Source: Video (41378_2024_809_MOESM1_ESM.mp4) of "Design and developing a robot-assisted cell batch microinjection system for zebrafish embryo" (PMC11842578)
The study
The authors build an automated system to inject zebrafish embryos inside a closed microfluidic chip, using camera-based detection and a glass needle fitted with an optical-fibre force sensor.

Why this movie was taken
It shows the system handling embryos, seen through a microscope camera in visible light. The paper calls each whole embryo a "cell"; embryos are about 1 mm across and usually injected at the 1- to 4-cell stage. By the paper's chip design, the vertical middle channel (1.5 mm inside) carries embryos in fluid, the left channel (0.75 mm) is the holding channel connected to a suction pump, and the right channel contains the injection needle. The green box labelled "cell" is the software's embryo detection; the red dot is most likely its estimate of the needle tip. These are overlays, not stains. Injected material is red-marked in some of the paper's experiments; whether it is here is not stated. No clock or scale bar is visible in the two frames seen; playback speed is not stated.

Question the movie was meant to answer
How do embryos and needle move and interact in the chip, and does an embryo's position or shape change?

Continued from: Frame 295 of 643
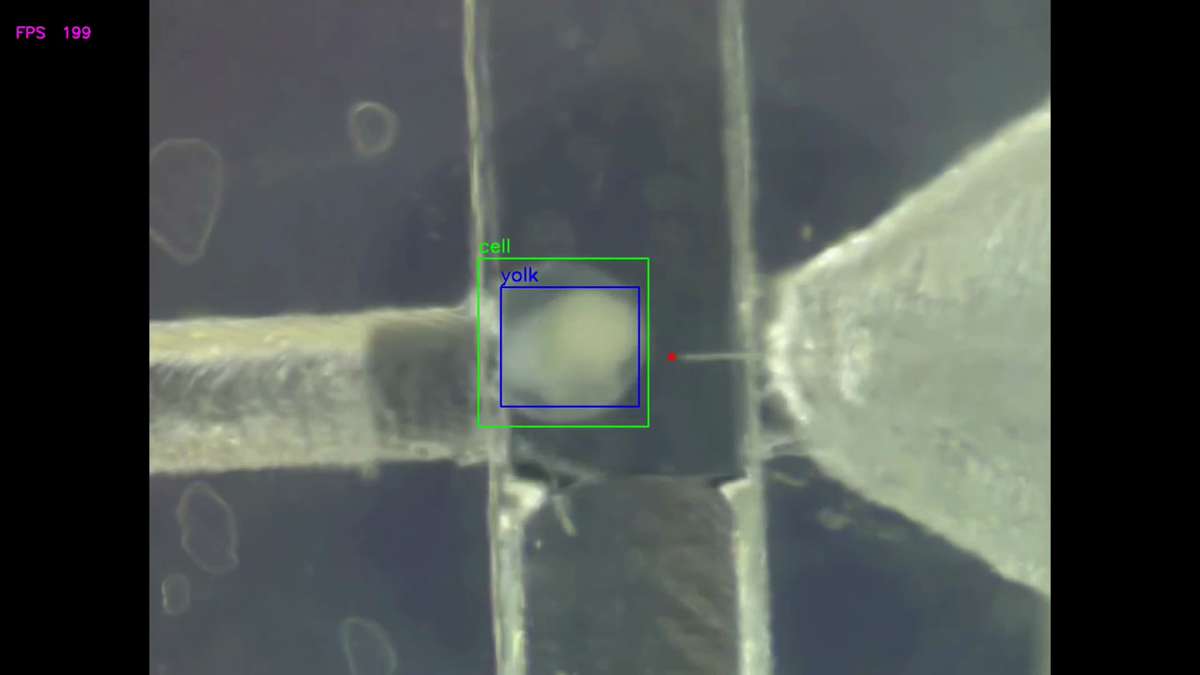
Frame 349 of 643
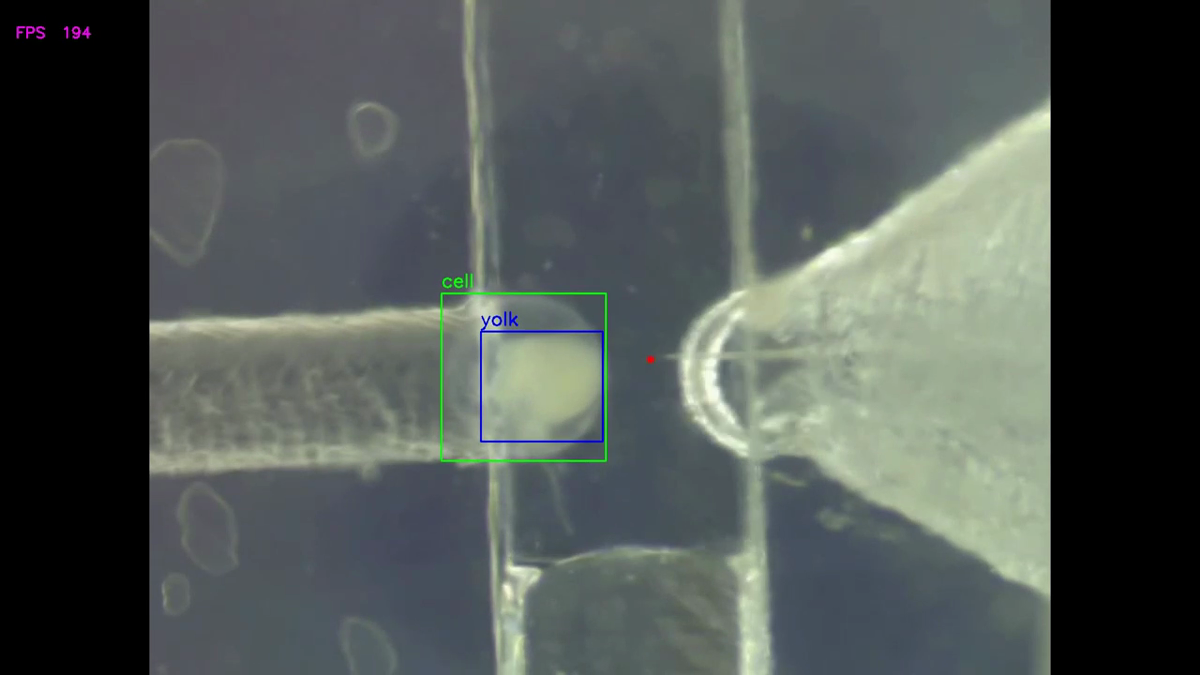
Suction finally seats the zebrafish embryo: it slides about 0.2 mm into the holding mouth and 0.2 mm back along the channel, almost centring on the opening, then stays put for most of the interval. Liquid fills the visible holding channel as it seats. The bubble front then bulges and withdraws about 0.4 mm, but the embryo shifts by only about 0.05 mm and then returns, unlike in earlier retreats, so a pressure difference across the chorion probably holds it against the rim. The chorion stays round, so the suction probably does not greatly deform it.

The paler lobe stays on the mouth side, and only a slight settling of the inner body shows. The yolk lies close under the chorion facing the needle, strengthening the expectation that a straight stroke would reach yolk first.

Late on, a curved liquid–gas boundary pushes from the needle channel around the shaft, probably gas, and the tip appears to advance about 0.1 mm. It remains about 0.25 mm from the chorion, so injection has not begun.

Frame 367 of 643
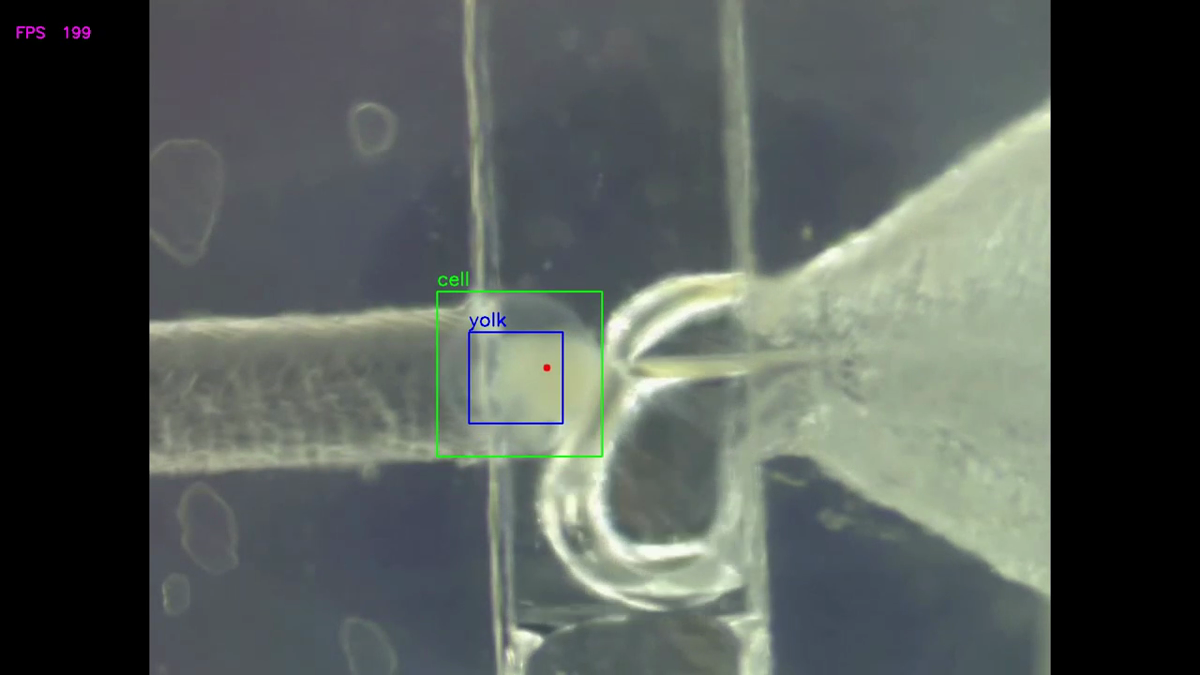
The zebrafish embryo stays held by suction as the needle drives in, and the tip has probably entered the yolk. A progressively thicker part of the shaft reaches into the channel, and after one erratic jump the tip marker moves steadily inward, ending about 0.3 mm inside the chorion in projection. The needle-facing chorion shows no lasting dent, which would fit an elastic envelope rebounding after puncture. But gas hides the tip, so passage above or below the embryo cannot be excluded, and no delivery or leakage is visible.

The gas from the needle channel balloons quickly until it meets the chorion, then spreads more slowly back along the middle channel while the older bubble front retreats about 0.4 mm. The embryo moves only about 0.02 mm deeper, supporting firm seating.

The paler lobe still faces the holding mouth, so blastomere delivery would depend on cytoplasmic streaming. The shrinking "yolk" box excludes yolk still visible beside the gas, so it doesn't show the yolk being compressed.

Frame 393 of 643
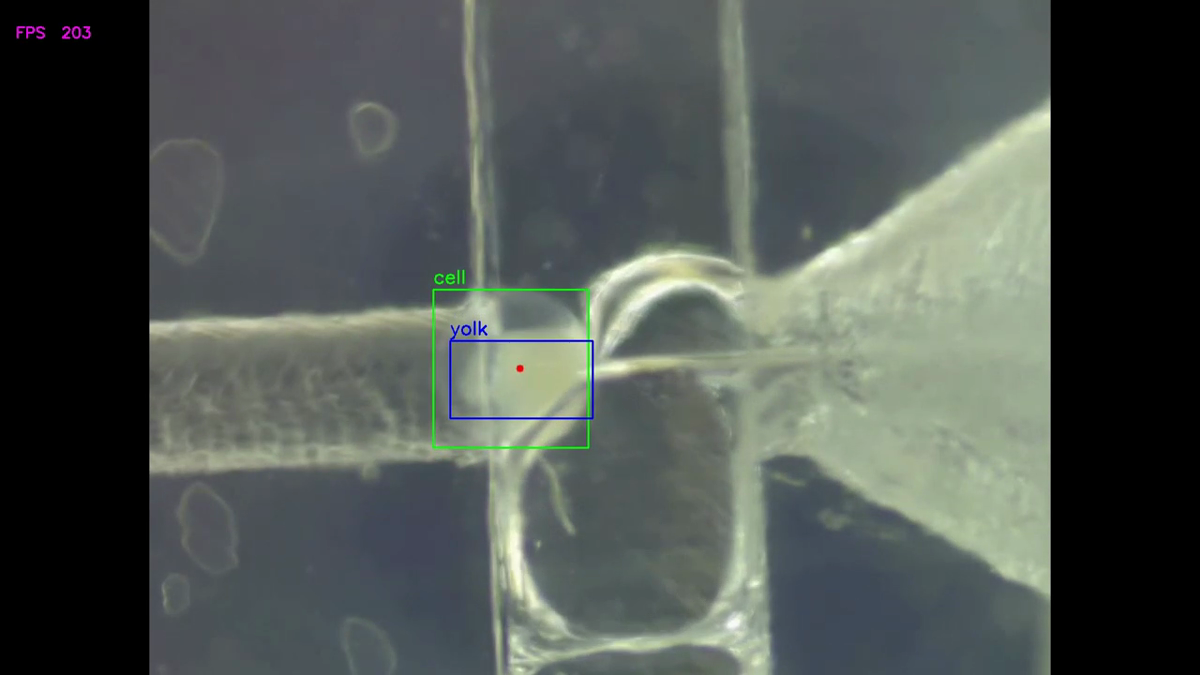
The needle nears the end of its stroke while suction keeps the zebrafish embryo seated, and the tip now lies probably near the middle of the embryo, within or beneath the yolk. The tip marker moves about 0.15 mm farther inward, mostly early, then slows almost to a stop roughly 0.4 mm inside the chorion in projection. The shaft can be followed only to the chorion, so a pass above or below still cannot be excluded.

The needle-facing chorion edge shifts about 0.08 mm toward the holding mouth and the far edge only about 0.03 mm, which suggests slight compression between needle or gas and rim. The yolk's rounded leading shoulder also flattens and reaches the chorion. Soft yolk spreading under that load probably explains this, though a small yolk leak into the perivitelline space, or refraction by the gas, could look similar.

Gas expands on both sides of the shaft and overlaps the embryo's trailing flank. The strand seen there stays put and was already beside the wall before the embryo arrived, so it is debris rather than escaping yolk. No injected material is visible.

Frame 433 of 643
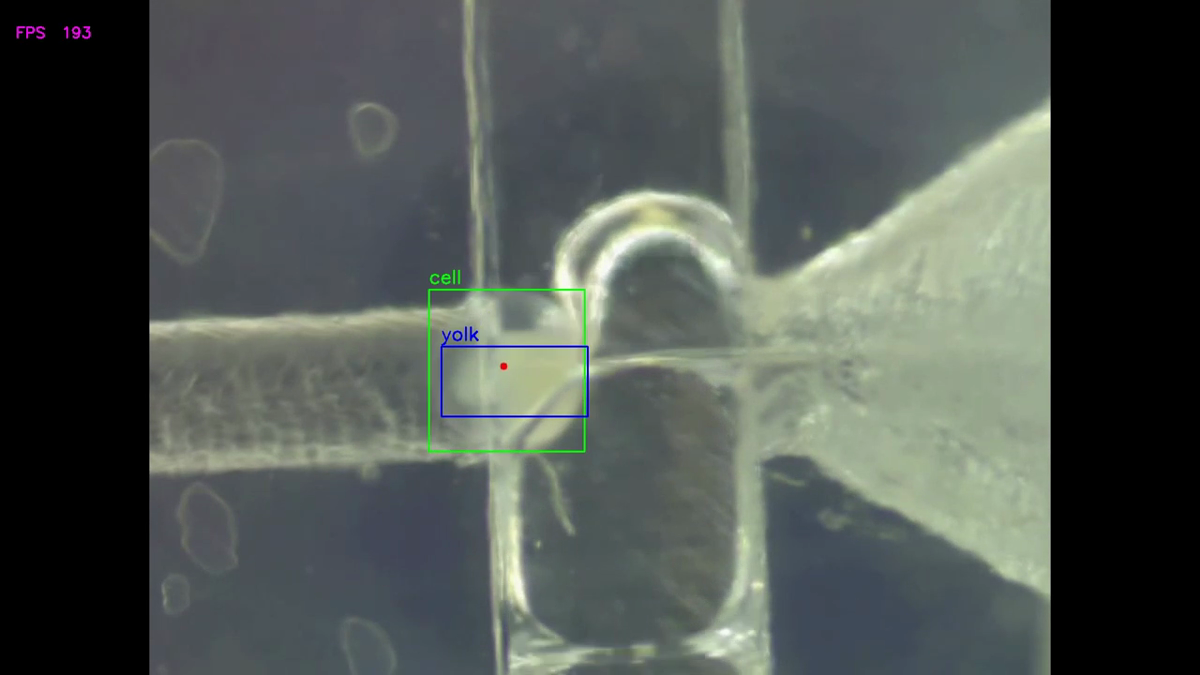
The needle creeps a last short distance and stops: its tip marker moves about 0.1 mm deeper, then stays still over the last part of the interval, about 0.5 mm inside the chorion in projection. The held zebrafish embryo shifts only about 0.03 mm into the holding mouth, with both chorion edges moving by similar amounts, so the earlier compression does not visibly grow. That fits a tip sliding through soft yolk, although passage above or below remains possible because the shaft cannot be followed inside the embryo.

The paler lobe stays in the holding mouth, so the marker now lies near its border with the yolk. If the tip is truly inside, delivery here would shorten the path to the blastodisc or blastomeres, but no injected material or swelling is visible.

Gas pushes about 0.35 mm past the leading side and overlaps that flank. A pale patch there narrows the clear perivitelline gap; it is probably refraction at the gas edge, though slight yolk leakage is not excluded.

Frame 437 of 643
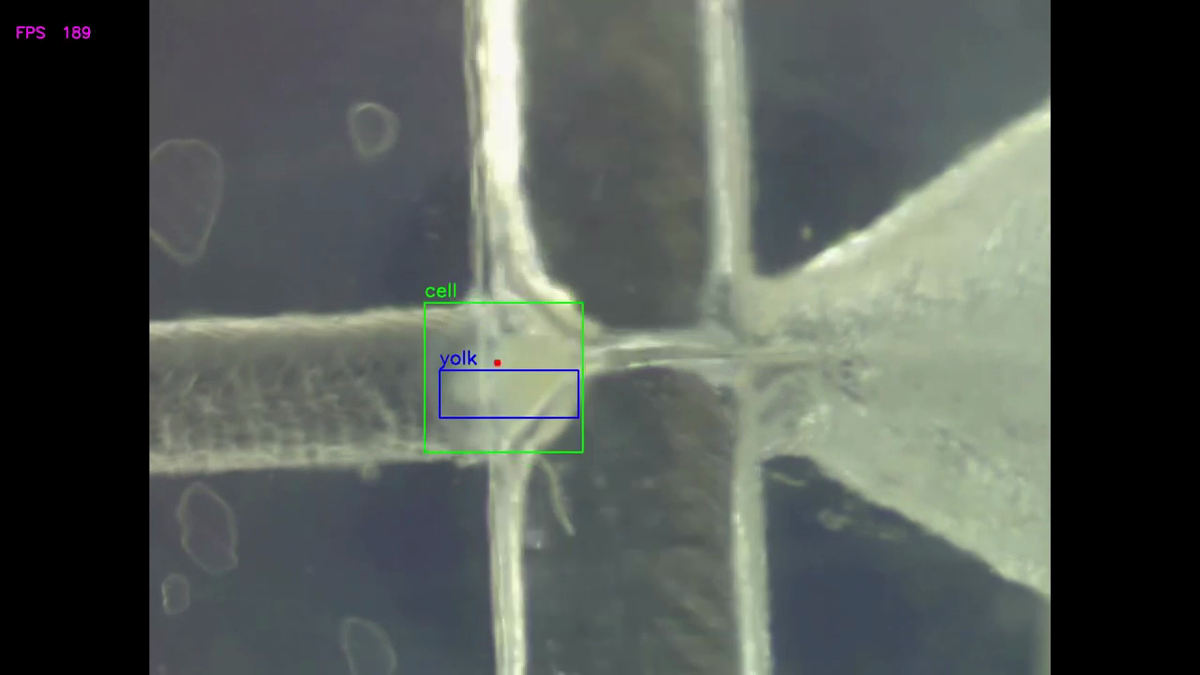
Suction keeps the zebrafish embryo seated while a sudden gas surge clears most of the liquid around it. At first the gas slug moves as a unit: its leading front and the liquid bridge behind it both advance about 0.6 mm. The bridge then vanishes and the front leaves view almost at once, so the bridge probably burst and joined the two gas bodies. The embryo and tip marker shift by no more than about 0.04 mm, and the needle has not withdrawn.

The holding channel shows no gas entry, unlike earlier when its mouth was open. The chorion and the liquid wedged around it probably seal the opening, with capillary forces helping to hold the embryo. Those wedges and a liquid sleeve along the needle should also keep it wet.

The clear gap on the leading flank is masked just as the gas edge rearranges, which favours refraction over yolk leakage. The paler lobe stays in the mouth; the shifted "yolk" box still omits visible yolk. No delivery is visible.

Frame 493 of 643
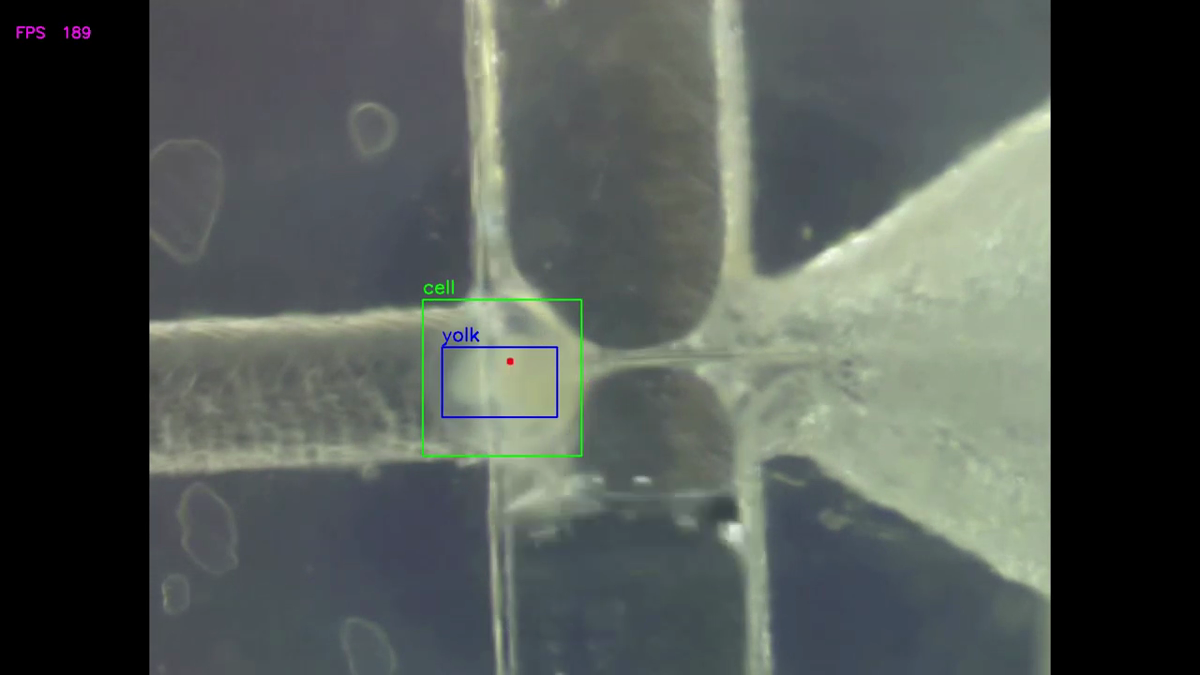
Suction and probably capillary adhesion keep the zebrafish embryo seated while liquid returns toward it from the entry side of the channel, along its trailing flank. The liquid front first reappears upstream and advances toward the embryo, backs off about half a millimetre as the gas bulges after it, then surges nearly 1 mm back and rejoins the liquid wedged beside the chorion. The embryo barely moves through these reversals and the holding channel stays free of gas, strengthening the seal interpretation. The returning liquid probably helps keep the embryo from drying, though gas still surrounds the needle's liquid sleeve and fills the channel on the leading side.

The oblique edge across the trailing flank disappears when liquid comes close, reappears as it retreats, and disappears again on its return. This favours refraction at a gas edge over yolk leakage. The newly clear chorion there is round and undented.

The paler lobe still faces the holding mouth, with no sign of cleavage. The tip marker wavers by less than 0.1 mm for most of the interval, so the needle has probably neither advanced nor withdrawn. No swelling or injected material is visible, so delivery remains unconfirmed.

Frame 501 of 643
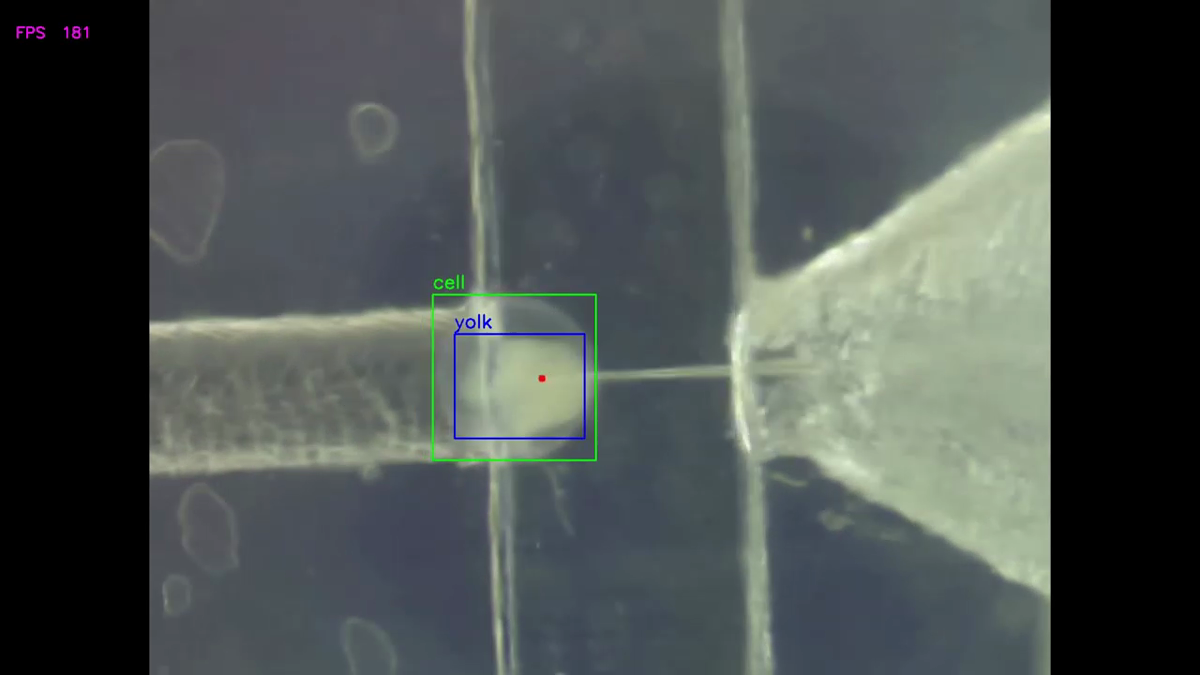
Liquid sweeps back over the zebrafish embryo from the entry side and clears the gas from the visible middle channel. The gas front first retreats about 0.5 mm beyond the chorion on the downstream side, then leaves view, rewetting the embryo and replacing the needle's narrow liquid sleeve. The embryo stays in the holding mouth, probably still held by suction, because any capillary adhesion at a gas edge should now be lost.

The tip marker moves about 0.2 mm outward, first with little embryo movement, then with the embryo following about 0.06 mm toward the needle. The shaft does not visibly thin where it crosses the channel, as it should if a tapered needle were pulling back, so real withdrawal is doubtful. Instead the shaft swings about 0.1 mm toward the trailing side as the gas edge leaves, with the embryo's centre hardly moving that way. Loss of the gas's capillary load on the shaft probably explains this. The needle-facing yolk tapers in the same moment, through slight rolling or a tug on soft yolk.

The shaft is crisp up to the chorion but only a faint streak within the embryo outline, so it does not lie in front of the embryo. It is inside or beneath. With gas gone, the chorion is round and the perivitelline space clear on both flanks, so the earlier pale patch was refraction rather than a visible yolk leak. The paler lobe still faces the mouth; delivery remains unconfirmed.

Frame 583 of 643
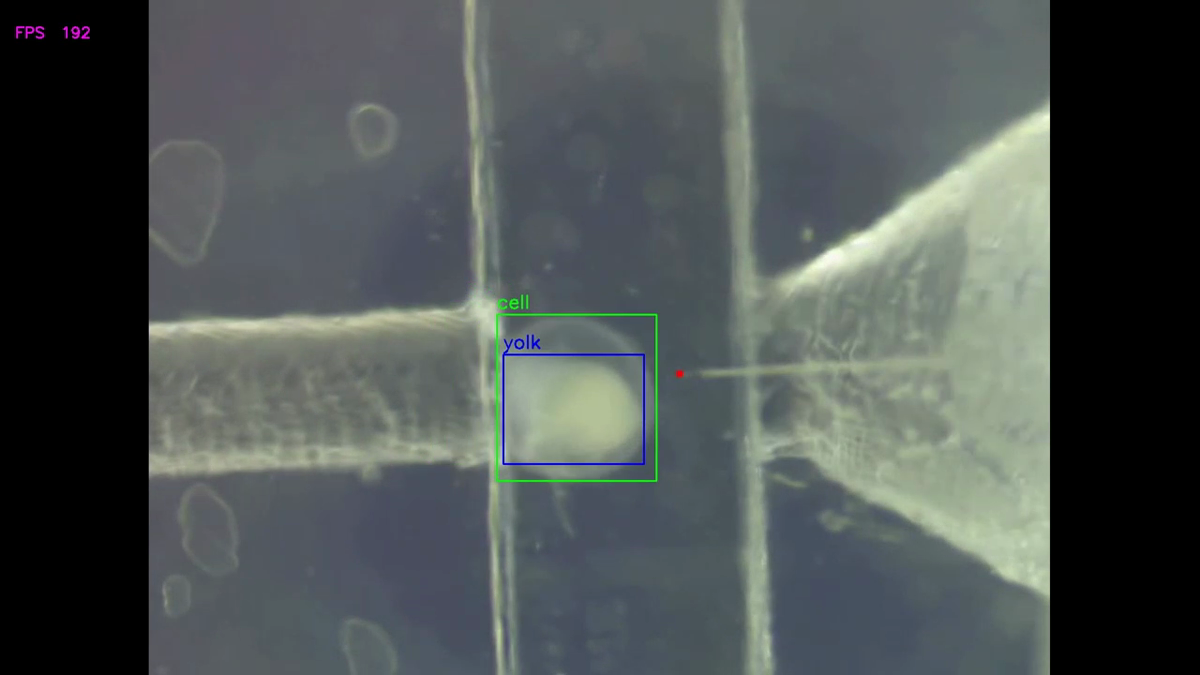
The needle comes clear of the zebrafish embryo, which is released from the holding mouth and does not visibly collapse. For most of the interval embryo and shaft stay still, possibly a dwell for delivery. The shaft shows as a faint streak running roughly 0.3 mm into the yolk's outline, fading sharply at the chorion. That fits a shaft inside the yolk, or beneath it, rather than one passing in front.

Withdrawal then comes abruptly. The streak vanishes, the shaft thins where it crosses the channel, and its end soon appears just outside the chorion, while the software's marker lags inside the yolk. The embryo has moved only about 0.1 mm by then and travels about 0.3 mm more after the shaft end is visibly free. Liquid floods far into the needle channel as this begins, so easing suction and flow probably unseat the embryo more than needle drag does. The tip ends about 0.15 mm outside the chorion.

The yolk stays tapered toward the needle until the shaft has left, then rounds up and pulls back from the chorion. This recovery supports penetration, although flow or rolling could contribute. The chorion is round, its perivitelline space is clear, and no puncture or yolk leak shows; such a small hole may be unresolved. The paler lobe still faces the holding side without visible furrows. No injected material is visible, so delivery and survival remain unproven.

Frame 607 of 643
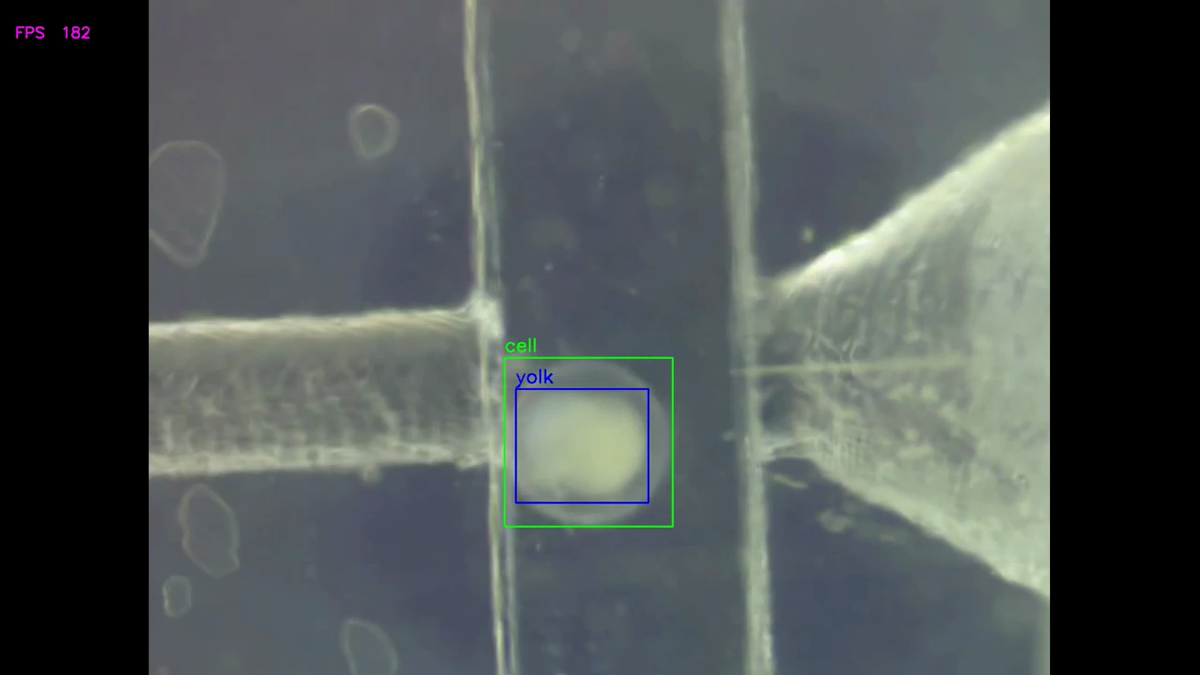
The zebrafish embryo is now fully free of the needle and coasts to rest beside the holding mouth. It drifts about 0.3 mm along the channel away from the needle's line, back toward the side it entered from, fastest at first and almost still by the end. Meanwhile the needle retreats a further 0.2 mm or so, back to the channel wall. The embryo moves only about 0.1 mm or less off the mouth, so nothing visibly tethers it to the shaft. Residual flow, damped by drag near the wall, best explains the drift. Suction no longer holds the embryo, since it slides past the mouth's edge.

The inner body keeps rounding. The broad paler lobe narrows and clear perivitelline space opens on the holding side, probably as the soft embryo relaxes, though slight rolling could contribute. The lobe still faces that side, and a small indentation at its border with the yolk doesn't establish cleavage.

The chorion stays round, without visible yolk leakage or collapse. This suggests any puncture caused no gross early rupture, but neither delivery nor survival is shown.

